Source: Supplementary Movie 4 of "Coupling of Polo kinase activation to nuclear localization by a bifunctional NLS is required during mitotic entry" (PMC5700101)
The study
The authors work on Polo, a Drosophila kinase that regulates mitosis and cytokinesis. They express GFP-tagged normal and mutant forms in cultured Drosophila cells and in embryos, and film where each form is found through the cell cycle.

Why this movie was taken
It follows one mutant form in a live D-Mel cell (a Drosophila cultured cell line) around the start of mitosis. In Polo T182A, threonine 182, the phosphorylation site in the activation loop of the kinase domain, is replaced by alanine, so it cannot be phosphorylated there. Three panels, left to right: Polo T182A-GFP (green), RFP-Lamin (red, marks the nuclear envelope/lamina), and the merge. Spinning disk confocal, one picture every 3 min, 8 frames; the printed clock runs from -15 min to 6 min. The authors set time 0 at nuclear envelope breakdown, judged from the RFP-Lamin signal. Scale bar 5 µm.

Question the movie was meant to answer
Where is Polo T182A-GFP in the cell relative to the nucleus marked by RFP-Lamin, and does its distribution change over the period filmed?

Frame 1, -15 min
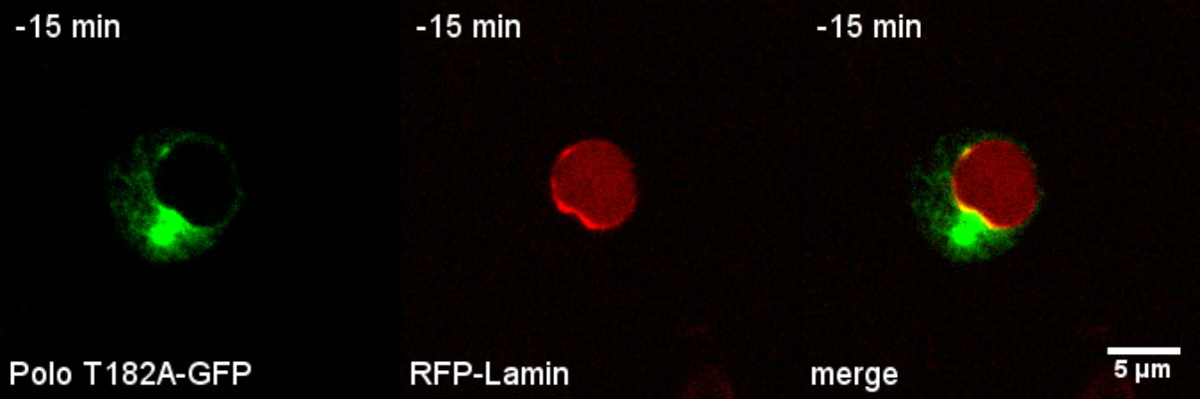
Polo, the Drosophila relative of Plk1, helps drive a cell from G2 into mitosis, binding its targets through its Polo-box domain and becoming active when threonine 182 in its activation loop is phosphorylated. In other work, the interphase kinase is held largely on cytoplasmic microtubules by Map205 (PMC11682627), and normal Polo enters the nucleus before the envelope breaks down, where it can help activate Cdk1 through Cdc25. The T182A mutant tests whether phosphorylation at this site is needed for that entry, or whether the kinase reaches the chromosomes only once the nuclear barrier is lost.

Fifteen minutes before breakdown, the cell still has a closed nucleus: RFP-Lamin fills the nucleoplasm up to a sharp edge, with almost none in the cytoplasm. Polo T182A-GFP is excluded from it, leaving the nucleus dark within a ring of cytoplasm. The mutant instead concentrates in a large mass pressed against the nucleus, with fainter, fibrous signal through the cytoplasm and a small focus elsewhere on the nuclear rim. The mass is probably a centrosome and its surrounding microtubules, and the small focus perhaps the second centrosome, though no marker confirms this. The lamina is thickened mainly where it faces these two sites, about twice the nucleoplasmic level beside the mass and about 1.5 times beside the small focus, and it is indented beside the mass. This is consistent with microtubules pushing or pulling on the envelope there.

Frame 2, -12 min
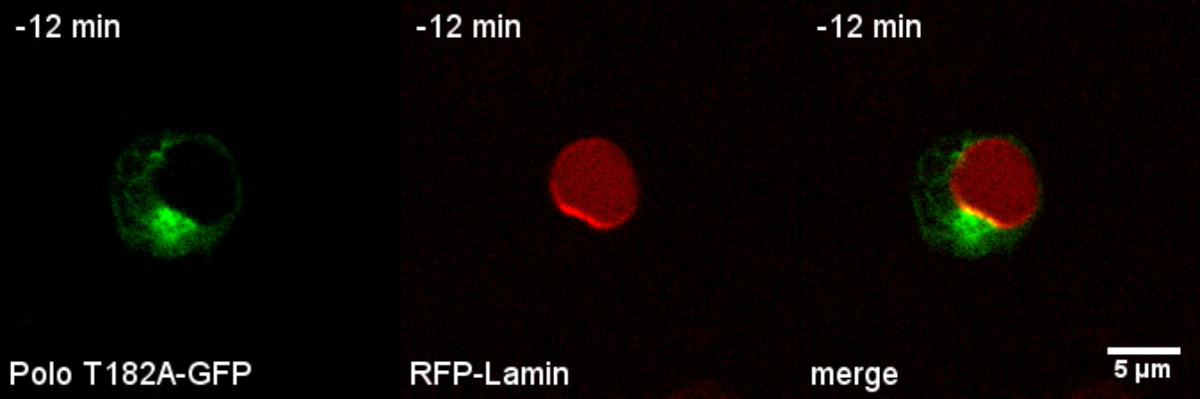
The nuclear barrier still holds 12 minutes before breakdown, and Polo T182A remains on the cytoplasmic side: RFP-Lamin still fills a smoothly bounded nucleus, and the mutant's signal inside it stays at background. In the companion film of normal Polo, the diffuse kinase inside the nucleus has hardly risen by this time either, but a few small nuclear foci have already formed. The mutant shows no such foci, a first hint that T182 phosphorylation helps the kinase reach the chromosomes early, although this compares one cell with one cell.

In the cytoplasm, the mutant's juxtanuclear mass has become dimmer and less compact, while fine strands stand out through the surrounding cytoplasm. The mutant's signal across the whole optical section has dropped by about a fifth, so the brightest part has probably moved slightly out of the confocal plane, although microtubules around the presumed centrosome may also be rearranging. The small focus on the rim now looks like a patchy streak, which leaves its identity as a second centrosome unsettled. Lamin remains enriched where the mass touches the nucleus, but the indentation is shallower, so the local force on the envelope has probably shifted without rupturing it.

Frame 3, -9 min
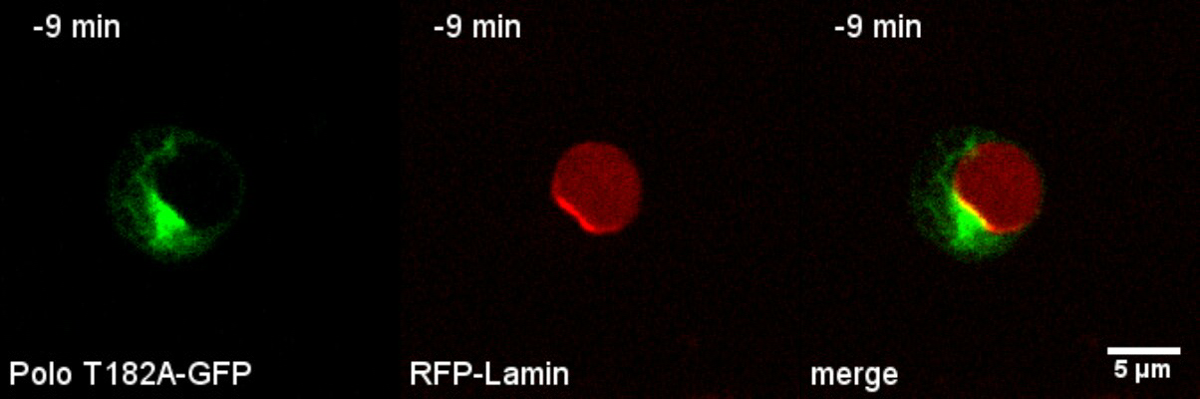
Polo T182A is still shut out of an intact nucleus nine minutes before breakdown, while its cytoplasmic pool gathers again against the envelope. At over 90 kDa, the GFP fusion is too large to diffuse readily through nuclear pores, so entry would need active import. The dark nucleoplasm suggests that little is being imported or retained; perhaps the unphosphorylated kinase keeps its nuclear localization signal hidden, which this movie cannot test.

The juxtanuclear mass is brighter and more compact than at -12 min, forming a wedge whose broad face lies along the lamin-rich, flattened side of the nucleus. Its earlier dimming was therefore temporary, perhaps a focus change, rather than the start of dispersal. A tapering band now runs from the wedge along the rim toward the smaller patch, as microtubules from a centrosome might, though membrane-associated kinase could look similar. RFP-Lamin remains continuous and fills the nucleus, so crowding at the envelope has not become entry.

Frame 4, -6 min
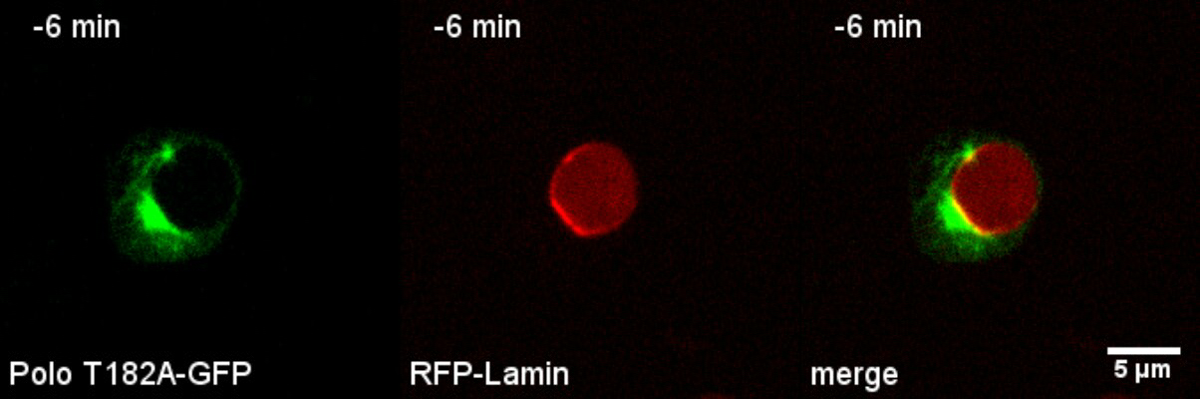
The cell appears to be organizing two poles on the nuclear surface before breakdown, with Polo T182A gathering at both but still kept out of the nucleus. The patch on the rim has tightened into a bright, compact focus, joined to the larger wedge by a band hugging the envelope. RFP-Lamin is again enriched beside this focus, more strongly than when the focus was first seen, as it is beside the wedge. Together these favour the second-centrosome reading left unsettled earlier, although a centrosome marker is missing and a small focus shift could also sharpen the spot.

In other work, centrosomes recruit Polo as they mature, largely through its Polo-box domain, so a kinase lacking T182 phosphorylation could still dock there; in the companion embryo film, T182A marks paired foci beside each nucleus, as centrosomes would. Endogenous Polo, if present, may supply the activity. The nucleus has lost its inward dent and is only flattened against the wedge, so local force on it has probably eased. RFP-Lamin still fills a closed nucleus, and the mutant remains close to background inside. In the companion cell, normal Polo has by this time filled the nucleus to about the cytoplasmic level, so the two forms now clearly differ.

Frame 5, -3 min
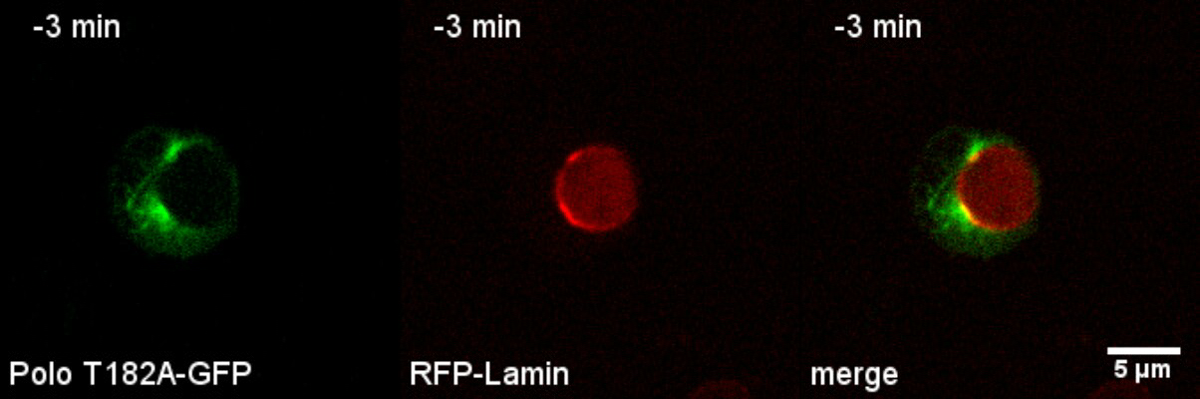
The mutant kinase is shifting from one dominant mass towards two presumed poles of more similar brightness, just before breakdown. The larger wedge has shrunk and frayed into strands, while the second focus has lengthened into a thicker streak along the nuclear rim. A straight strand now crosses the cytoplasm from near that streak towards the wedge, probably a microtubule bundle carrying Polo T182A. In other work, both T182 phosphorylation by Aurora B and phosphorylation of Map205 by Cdk1 release Polo from Map205 (PMC11682627), so the mutant may stay partly tethered to microtubules here. Because the wedge also dimmed at -12 min and then recovered, a focus change could explain part of its loss.

The barrier may be starting to leak. RFP-Lamin still fills a closed, now rounder nucleus, but a little has appeared throughout the cytoplasm while the nucleoplasm has dimmed slightly. Polo T182A has at the same time risen weakly but evenly inside, to about a fifth of its cytoplasmic level. Opposite, simultaneous shifts of two proteins fit early permeability better than import of the kinase, although out-of-focus light could contribute. In the companion film, normal Polo is at this time almost twice as strong in the nucleus as in the cytoplasm, with bright nuclear foci. The mutant shows no such accumulation.

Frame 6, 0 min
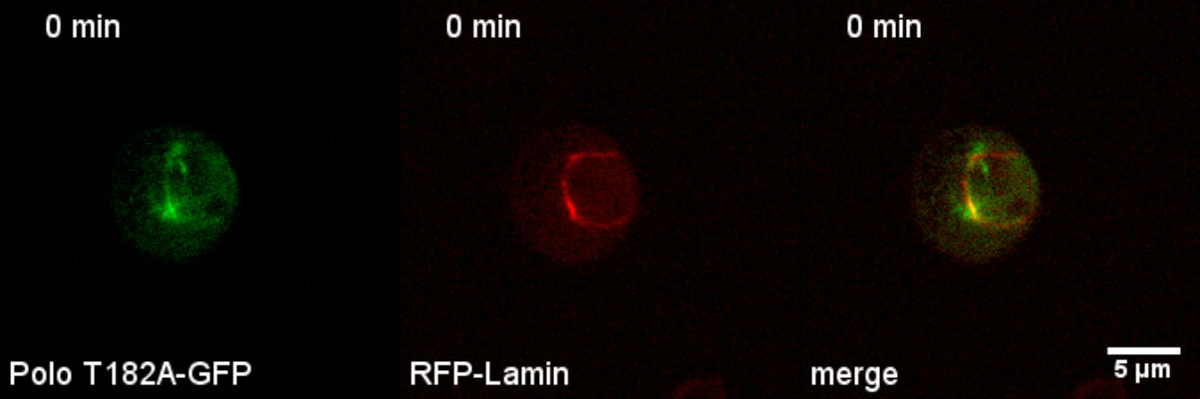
The nuclear barrier has now largely failed, and Polo T182A has flooded in during the same 3-minute interval. The soluble RFP-Lamin pool has spilled into the cytoplasm, while the mutant fills the formerly dark nuclear space and is already denser there than in the cytoplasm on the opposite side of the cell. The soluble lamin is also still more than 1.5 times denser in the nuclear space, so the two compartments are connected but not yet alike. A lamin rim remains, thickest facing the presumed poles, so the envelope has become leaky before its lamina has come apart. In Drosophila S2 cells, nuclear pores disassemble at mitotic onset, astral microtubules pass through openings at the poles, and much of the lamina and membrane persists for longer (PMC6003134). Entry therefore probably needs no import once the barrier is lost, which supports the mutation blocking early entry rather than access itself.

The larger presumed pole has sharpened into a star-shaped focus with a strand running along the envelope toward the second, fainter one, as expected of an aster. A short streak near that second pole lies just inside the rim, perhaps microtubules entering or mutant binding chromosomes. Small dark areas in the nuclear space may be chromatin, but no DNA marker shows this.

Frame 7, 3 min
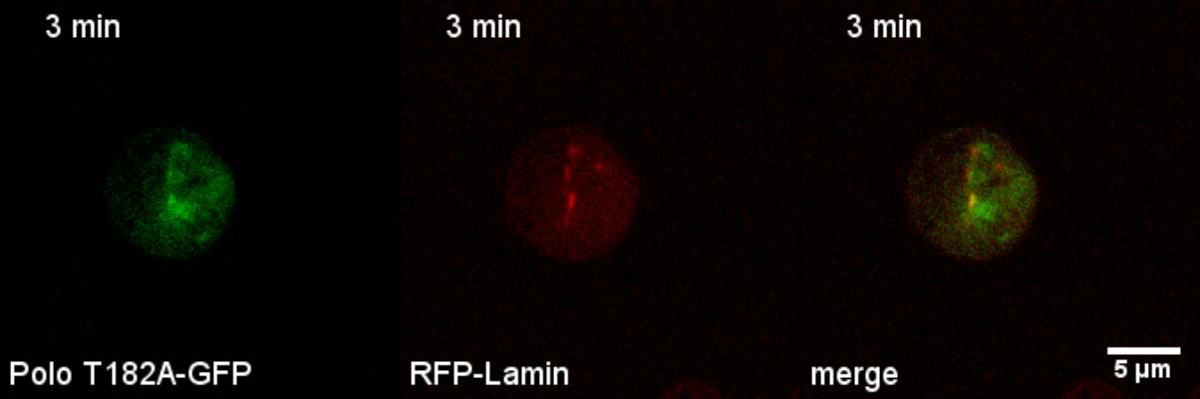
The lamina is now coming apart, removing the structural rim that survived the initial loss of the barrier. RFP-Lamin has broken into short fragments, while its soluble pool has spread through the cell but is still about 1.5 times denser where the nucleus was. Mitotic kinases, especially Cdk1, are known to disassemble lamins by phosphorylation; the fragments persist mainly on the side facing the presumed poles, where lamin was densest, so this stretch may simply take longer to dissolve.

Polo T182A stays inside the former nuclear region and is more than twice as strong there as in the cytoplasm on the opposite side of the cell. Because soluble lamin is also denser there, part of this probably reflects a space kept free of organelles or still screened by membranes. In other work, mitochondria are excluded from the S2 spindle region, and several soluble proteins stay in the nuclear space for about 10 minutes after it opens (PMC6003134). The mutant's contrast is greater than lamin's, so some binding may add to it.

The sharp star has given way to a broader patch that overlaps the largest lamin fragment and extends past it into the former nucleus, with weaker patches toward the second pole. Microtubules invading to build a spindle, carrying bound mutant, would explain this, as could binding to chromosomes; a focus shift may contribute. Persistent dark areas fit chromatin.

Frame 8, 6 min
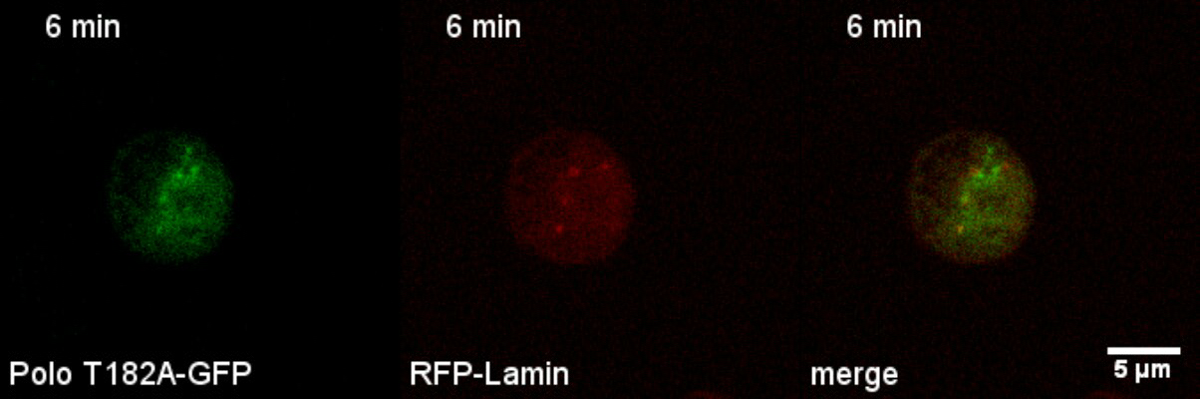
The cell has nearly finished dismantling its lamina, and Polo T182A is redistributing within the region the nucleus used to occupy. RFP-Lamin is down to a few dots in a diffuse pool, so the denser stretch facing the presumed poles was only slower to dissolve.

The mutant's broad patch has faded, and several small foci now lie in a curved row toward the second presumed pole. Three of them lie on or within 0.4 µm of lamin dots, so part of the row may be mutant held on remnants of the envelope. In other work, normal Polo docks through its Polo-box domain at centrosomes and at kinetochores, the microtubule-binding sites on chromosomes, and in the companion embryo film T182A also forms clusters of foci inside nuclei entering mitosis. The foci could therefore be kinetochores, or cross-sections of forming spindle fibres; no marker decides, and a focus shift may contribute. The diffuse kinase also remains denser there than across the cell, as the soluble lamin does more weakly, so exclusion of organelles from the region may explain part of it.

Over the whole film, Polo T182A stays out of the nucleus until the barrier begins to leak, then enters as it fails. In the companion cell, normal Polo fills the nucleus and forms foci there while it is still closed. The contrast supports a role for T182 phosphorylation in early entry, though each film shows one cell.

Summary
Polo helps drive mitotic entry, and the T182A mutant cannot be phosphorylated in its activation loop. From -15 to -6 min the nuclear barrier holds: RFP-Lamin fills a closed nucleus and Polo T182A stays in the cytoplasm. The mutant concentrates in a mass against the nucleus and along fine strands, probably a centrosome and microtubules. The mass dims at -12 min and recovers by -9 min, probably a focus change, then shrinks at -3 min. A second rim focus brightens at -6 min and persists at -3 min, suggesting that two poles are forming. The nucleus meanwhile loses its indentation and rounds up. At -3 min the barrier may begin to leak: a little lamin appears in the cytoplasm and a little mutant in the nucleus.

By 0 min the barrier has largely failed. Soluble lamin spills out and Polo T182A fills the nuclear space, although a lamin rim remains. That rim is in fragments at 3 min and a few dots at 6 min. The mutant then forms patches and small foci in the former nuclear region, possibly on spindle microtubules, kinetochores or envelope remnants. The cell thus enters mitosis, perhaps supported by endogenous Polo.

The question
Polo T182A is cytoplasmic and excluded from the nucleus before breakdown, then enters as the barrier fails. The movie answers this descriptive question clearly for one cell. The frames from -15 to -6 min show exclusion. At -3 min the mutant rises inside to about a fifth of its cytoplasmic level, just as lamin first appears outside, so leakage explains it better than import. The 0 min frame shows entry, and 3 and 6 min show the mutant remaining in the former nuclear region. The 3-min interval hides the exact order of leakage and entry. Whether T182 phosphorylation is required for earlier entry needs the companion film of normal Polo. There the kinase forms nuclear foci by -12 min, reaches the cytoplasmic level in the nucleus at -6 min and almost twice that level at -3 min, before most lamin escapes. The contrast supports the requirement, but rests on one cell of each kind.

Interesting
First, lamin is densest where the nucleus faces the mutant's mass and second focus, and remnants persist mainly on that side (-15 to 3 min). Microtubule forces might fold or thicken the lamina, slowing its disassembly. The association is clear here; the cause is uncertain. Depolymerizing microtubules, with a tubulin marker, would test it.

Second, after breakdown both proteins stay denser in the former nuclear region (0 to 6 min): soluble lamin about 1.5 times, the mutant about twice or more compared with the opposite side of the cell. A shared cause is likely, such as exclusion of organelles from the spindle region or membranes that still screen it, both described in S2 cells (PMC6003134). The mutant's larger contrast hints at extra binding, but less securely. FRAP, an inert GFP control and a membrane marker would help.

Third, the mutant gathers at two presumed poles before breakdown and forms a curved row of foci at 6 min, some beside lamin dots. The companion embryo film, where T182A marks paired foci beside each nucleus and clusters inside it, supports docking without T182 phosphorylation. In this cell, focus shifts and missing markers keep the sites tentative. Centrosome and kinetochore markers, Polo-box mutations and depletion of endogenous Polo would test this.

